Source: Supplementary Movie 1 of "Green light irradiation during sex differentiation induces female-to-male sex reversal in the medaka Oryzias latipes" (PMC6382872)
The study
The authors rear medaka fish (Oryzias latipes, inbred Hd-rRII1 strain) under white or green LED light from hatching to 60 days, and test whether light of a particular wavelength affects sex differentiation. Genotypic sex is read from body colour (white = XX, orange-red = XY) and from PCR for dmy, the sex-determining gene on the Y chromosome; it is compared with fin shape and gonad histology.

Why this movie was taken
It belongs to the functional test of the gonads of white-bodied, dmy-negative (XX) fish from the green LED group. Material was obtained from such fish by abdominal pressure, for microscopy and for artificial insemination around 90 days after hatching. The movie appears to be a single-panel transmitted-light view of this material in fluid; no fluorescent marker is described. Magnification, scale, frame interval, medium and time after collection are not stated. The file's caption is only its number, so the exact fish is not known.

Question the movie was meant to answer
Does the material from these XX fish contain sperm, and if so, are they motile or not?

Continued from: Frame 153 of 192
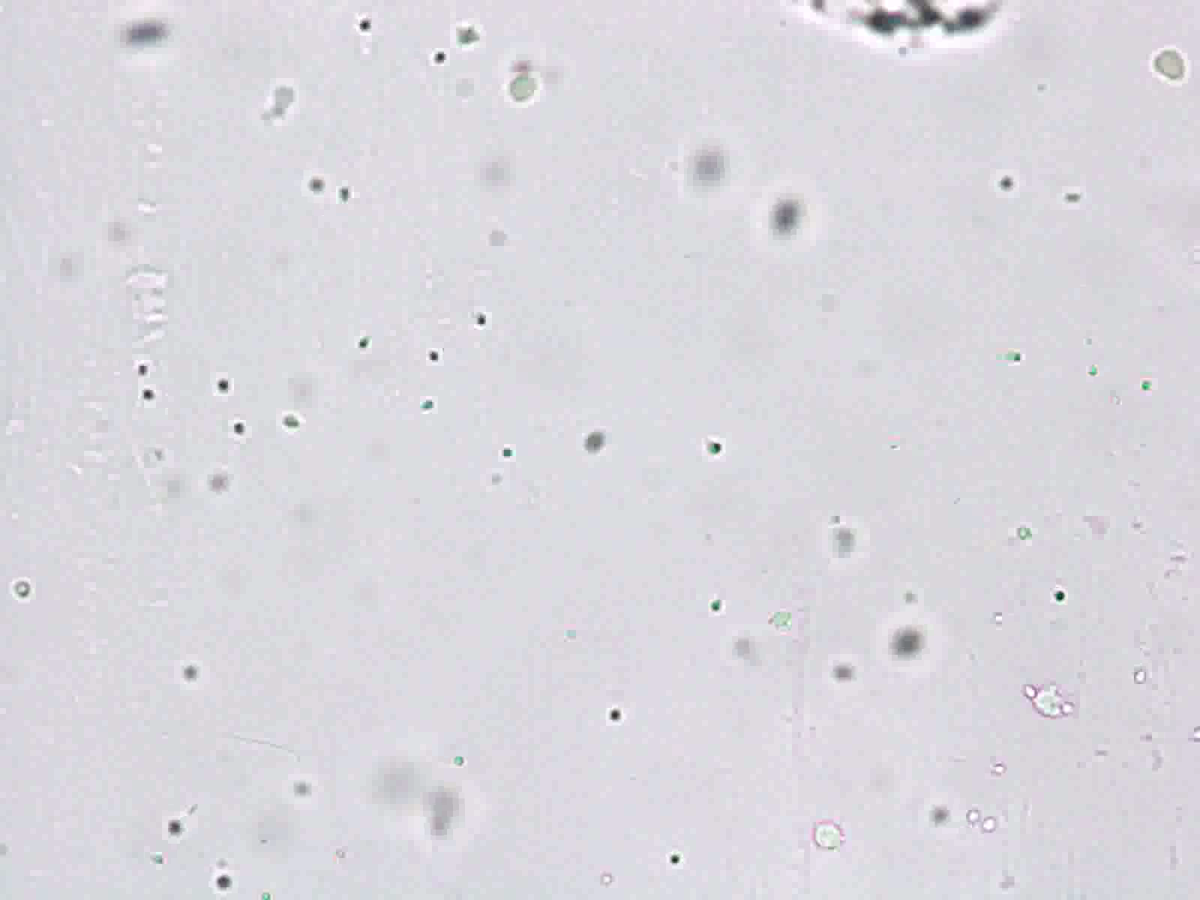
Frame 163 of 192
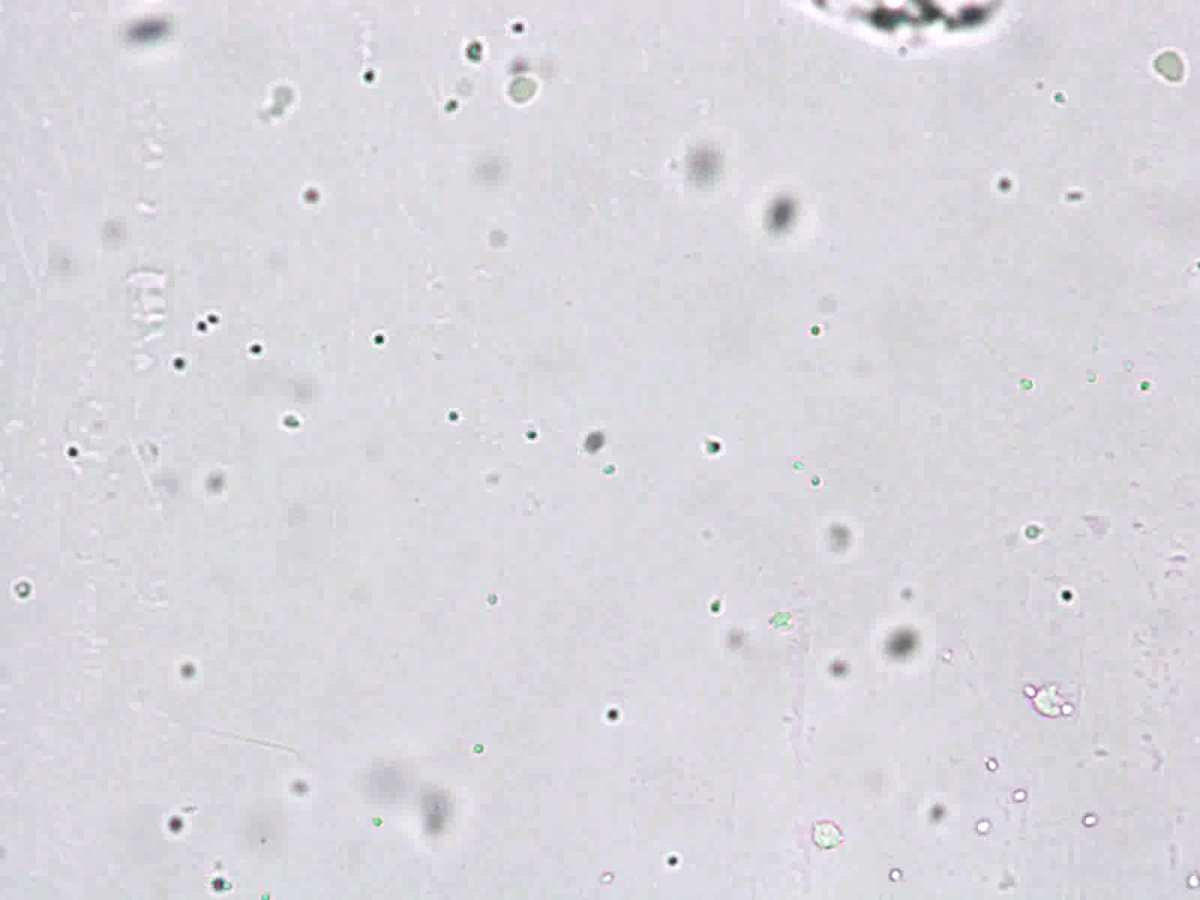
The XX-derived sperm pass through a crowded patch without clumping, so their surfaces show no general stickiness toward one another. At the left of the field, four heads come close together. One swims in from the left, slips between two slower cells rising through the same spot, and keeps going on an undulating course. A fourth arrives from the opposite side at steady speed, covering about 2.5 times the slowest cell's distance. One of the slower cells veers away around the time of the crossing, perhaps from contact or local fluid forces, although it may simply have turned. Only the fourth and the slowest still lie side by side, probably in passing. Because the cells arrive by different routes and most move apart again, chance crossing explains this better than chemotaxis.

Another sperm leaves a nearly stationary head and travels over twenty times the background drift, so strong thrust persists. The oval head and the two beside the irregular bright body stay put, which still favours attachment there.

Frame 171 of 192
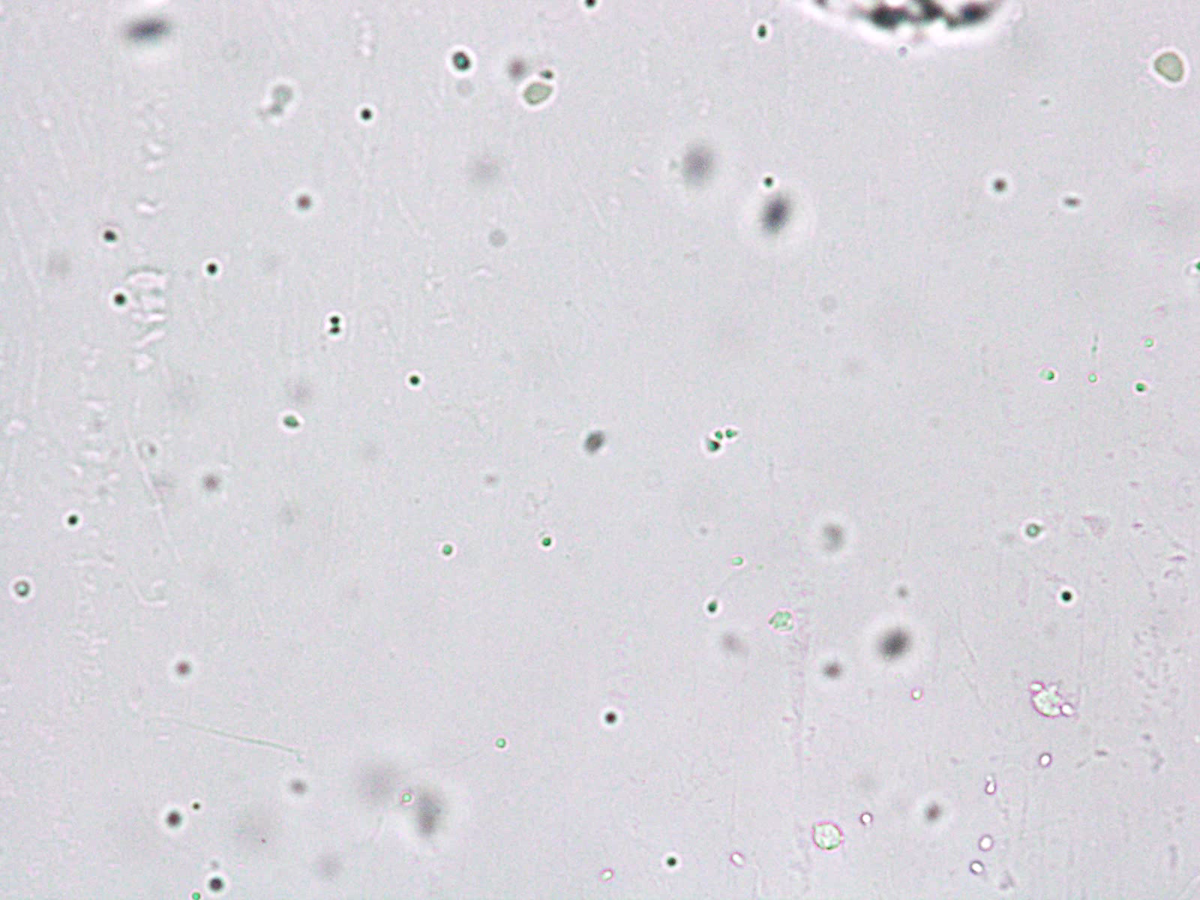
The XX-derived sperm again appear to do mechanical work on a neighbour: as one swims up to the large round cell near the top, that cell shifts about half its width along the sperm's heading, against the slight background drift, and looks narrower. The shift begins only as the sperm draws close, so contact or local fluid forces are likely. This strengthens the earlier idea of a flat, loosely held cell tipped by flagellar thrust, although what type of cell it is remains a guess.

At the left, the two heads last seen side by side briefly overlap and then separate, the faster leaving on its course, which confirms a passing encounter. Two others now meet from opposite sides and lie together; whether they stick is not yet clear. To their right, a swimming head trails a thin, bent thread opposite its heading, supporting propulsion from behind. Two sperm also reach a non-progressing head while another swims the opposite way, so flow did not gather them.

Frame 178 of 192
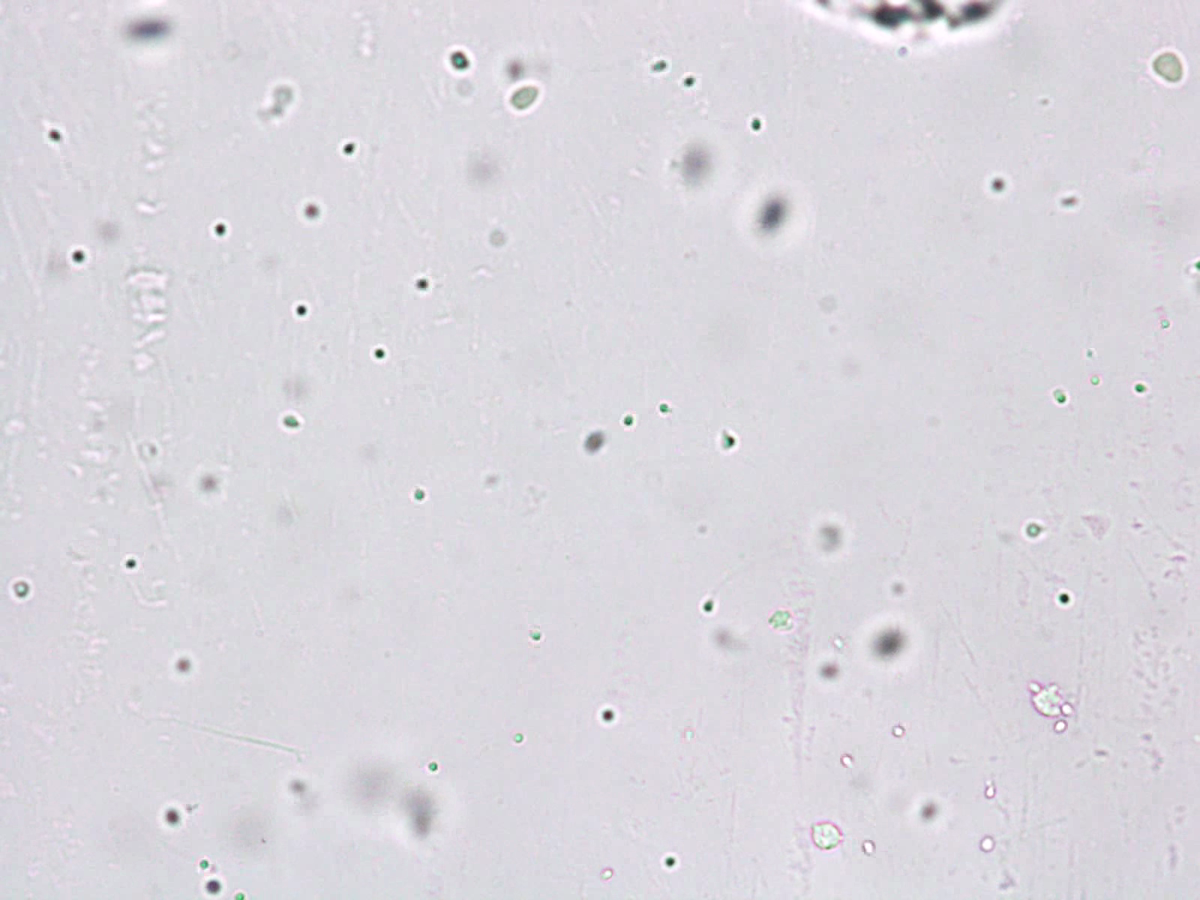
The XX-derived sperm meet and part again, which settles last time's open question: the two lying together did not stick. They slide past each other and continue in opposite directions, one covering about 2.5 times the other's distance. Likewise, both sperm that had reached the non-progressing head leave along similar paths while one head stays behind, so contact there did not trap them.

The sperm beside the large round cell swims off steadily, and the cell slips back most of the way within the first few views. The return as the push ends makes displacement by the sperm more convincing than drift and suggests a loosely tethered cell. Its outline stays narrow, however, so it has probably been left tilted: position recovers, orientation does not.

At the left, two swimming heads trail thin, bent threads behind them, consistent with flagellar propulsion, although the beat remains unresolved. Near the irregular bright body, a third head creeps close to the attached pair; its attachment is not established. The earlier tailed sperm still does not progress.

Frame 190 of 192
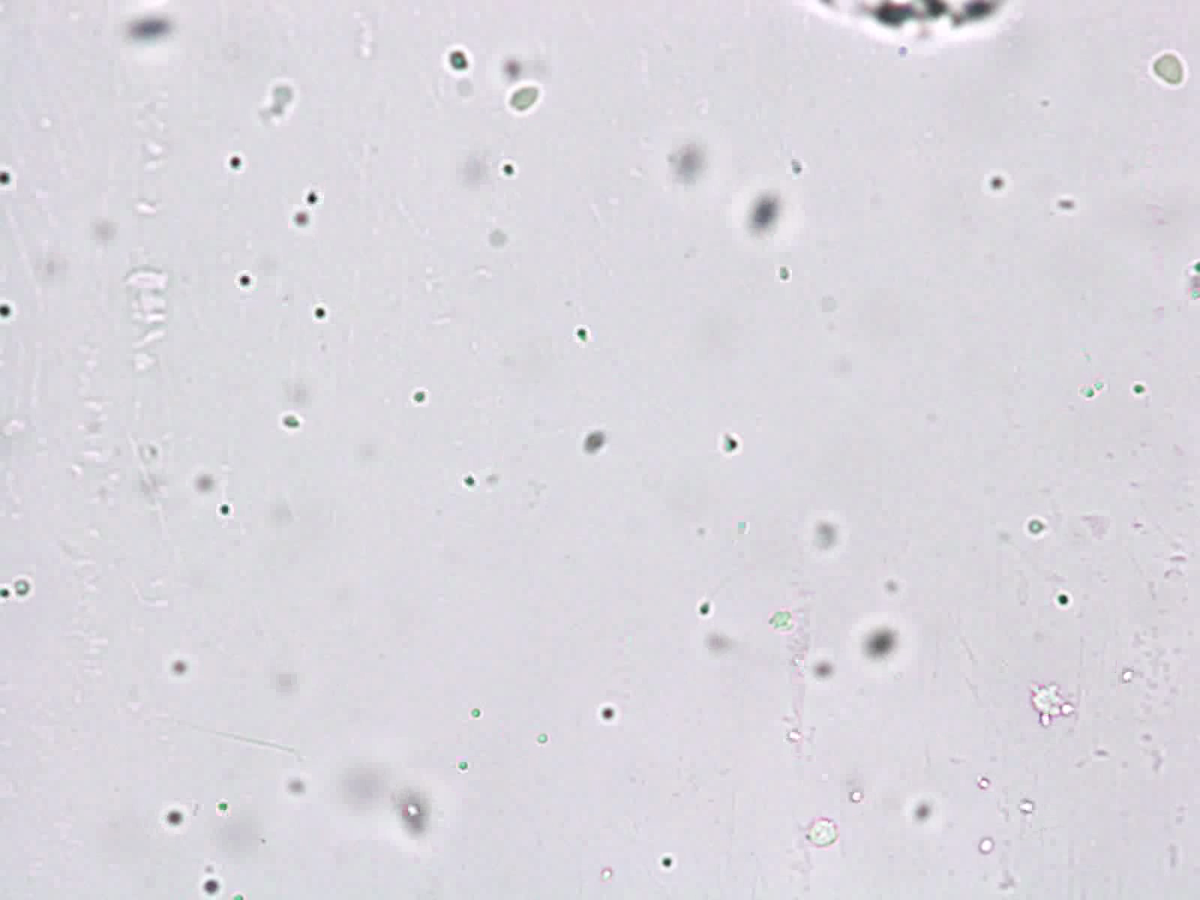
The XX-derived sperm are still generating strong, independent thrust as the movie nears its end, so no widespread motility loss appears within this recording. Two that start side by side near the field's centre diverge: one skirts the small blurred body and covers about twenty times the background drift, the other about two-thirds of that. At the left, a pair keeps similar speeds on nearly parallel paths, while a neighbour swims the other way and another bends upward along an arc, probably from an asymmetric beat or drag near the glass.

At the irregular bright body, the third head touches one of the two attached heads for a few frames and then swims off, so contact there does not always hold a cell. A fourth then swims straight up to the body's edge as the interval ends, while the long-attached head on the far side fades from its place. The oval head, the earlier tailed sperm and several others still do not progress.

The motility question is answered: this sample contains many motile sperm and some non-progressing cells. It cannot by itself show that green light caused the male development or that these sperm fertilize eggs.

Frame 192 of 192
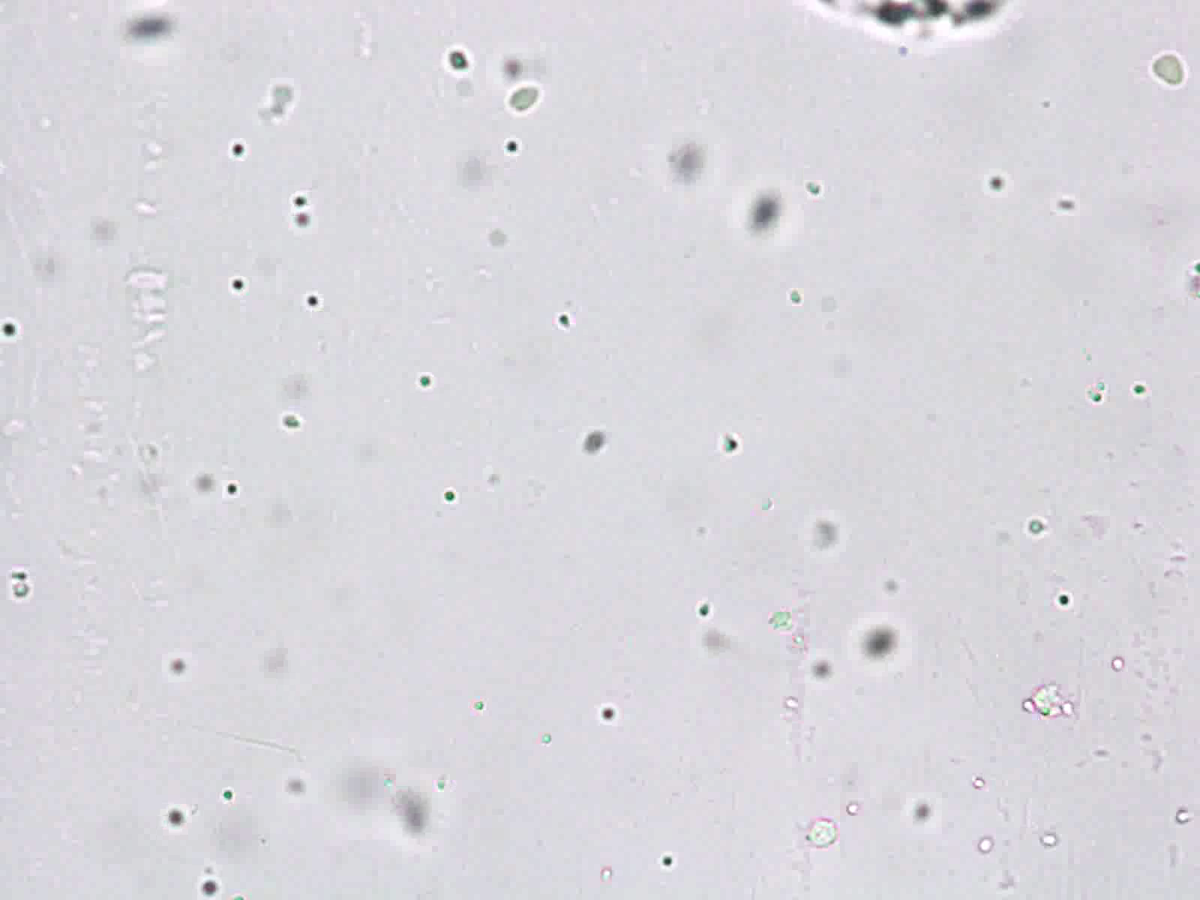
The XX-derived sperm are still swimming independently at the movie's last frame, so motility persists throughout this recording. Over these two short steps, neighbours in the upper centre move in nearly opposite directions. Elsewhere, the fastest heads cover about three to four times the distance of the slowest swimmers, so unequal flagellar thrust still explains the motion better than flow. A blurred body in the lower left also shifts farther than most other blurred ones, and is probably a sperm swimming out of focus.

At the left edge, a small head reaches a stationary, ring-like body and moves along its edge, while the body stays in place. At the irregular bright body, the newly arrived sperm probably does much the same, sliding round the edge from its lower side toward the left. The head that had been held there for more than a hundred frames is no longer in its place, while the other attached head stays. The newcomer may have dislodged it, or it may have moved over the body and out of focus; either way, its adhesion was long but not permanent. The oval head and the earlier tailed sperm remain non-progressing.

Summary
Dmy normally starts testis development in medaka, yet this material from green-light-reared XX fish holds many swimming sperm. In a working sperm, dynein burns ATP to slide the axoneme's microtubules, and the bending flagellum pushes the head forward. The frame interval is unknown, so times are frame numbers. Frame 1 shows small, sperm-like heads; by frame 16 many swim along separate paths. Suspended bodies drift slightly one way throughout, and the best swimmers cover ten to twenty times that distance, also against it. Just after frame 89 a trailing thread changes its bend behind an advancing head, the best evidence of an active flagellum, although beat frequency stays unresolved. A sperm towing a fragment reverses its tilt in most successive frames (44–137), probably rocked by the beat. Two non-progressing heads carry long threads without visible bending waves (near 80–121). Sperm displace a stationary head (33–50), deflect at an obstacle (116–131), pass close without clumping (153–178) and probably nudge a larger round cell (61, 167–171). One swimmer halts at frame 118 and sets off again near 149. Motility persists to frame 192 with no general slowing, while several heads never progress, whether stuck, immotile or dead.

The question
Yes: the sample contains sperm, and many are motile. The movie answers this clearly for the sample as a whole. Frames 1–30 show self-propulsion, because similar heads travel in opposite directions at different speeds; frame 56 separates swimming from drift, and frames 190–192 show that it persists. Identification as sperm rests on small heads, directed swimming and trailing threads (41, 89–93). The motile fraction is only partly answered, since non-progressing heads may be attached rather than immotile, as the halt and restart (118–149) shows. Medaka sperm can stay motile for 30 minutes or more after activation (PMC11208518), so a short clip of unknown delay cannot judge endurance. The movie cannot verify XX genotype, show that green light caused masculinization, or prove fertilizing ability.

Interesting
First, one cell swims in, stops at frame 118, holds its place for about 30 frames, then leaves at about twice its arrival speed. It may have stuck to the glass and broken free, as mouse sperm do (PMC4354980), or paused and resumed its beat. I am confident of the stop and restart, but unsure why. High-speed imaging of tails on non-stick glass, with a viability dye, would tell these apart.

Second, heads gather at one irregular bright body: none at frame 71, one from about 75, two from about 137. A third touches and leaves (179–185), and when a fourth arrives (190) the first is no longer in its place. This could be a sticky surface, physical trapping or, less likely, attraction. Confidence is good for long but reversible retention and low for attraction. Tracking arrivals around this material and inert beads would test it.

Third, swimming speeds differ several-fold between neighbours throughout (30, 41, 192). ATP supply, axoneme quality or wall drag could differ, or sperm may vary in maturity. The spread is clear, though swimming in depth affects it; its cause is not. Compare tracked XX and XY sperm in identical chambers, with ATP assays and electron microscopy.

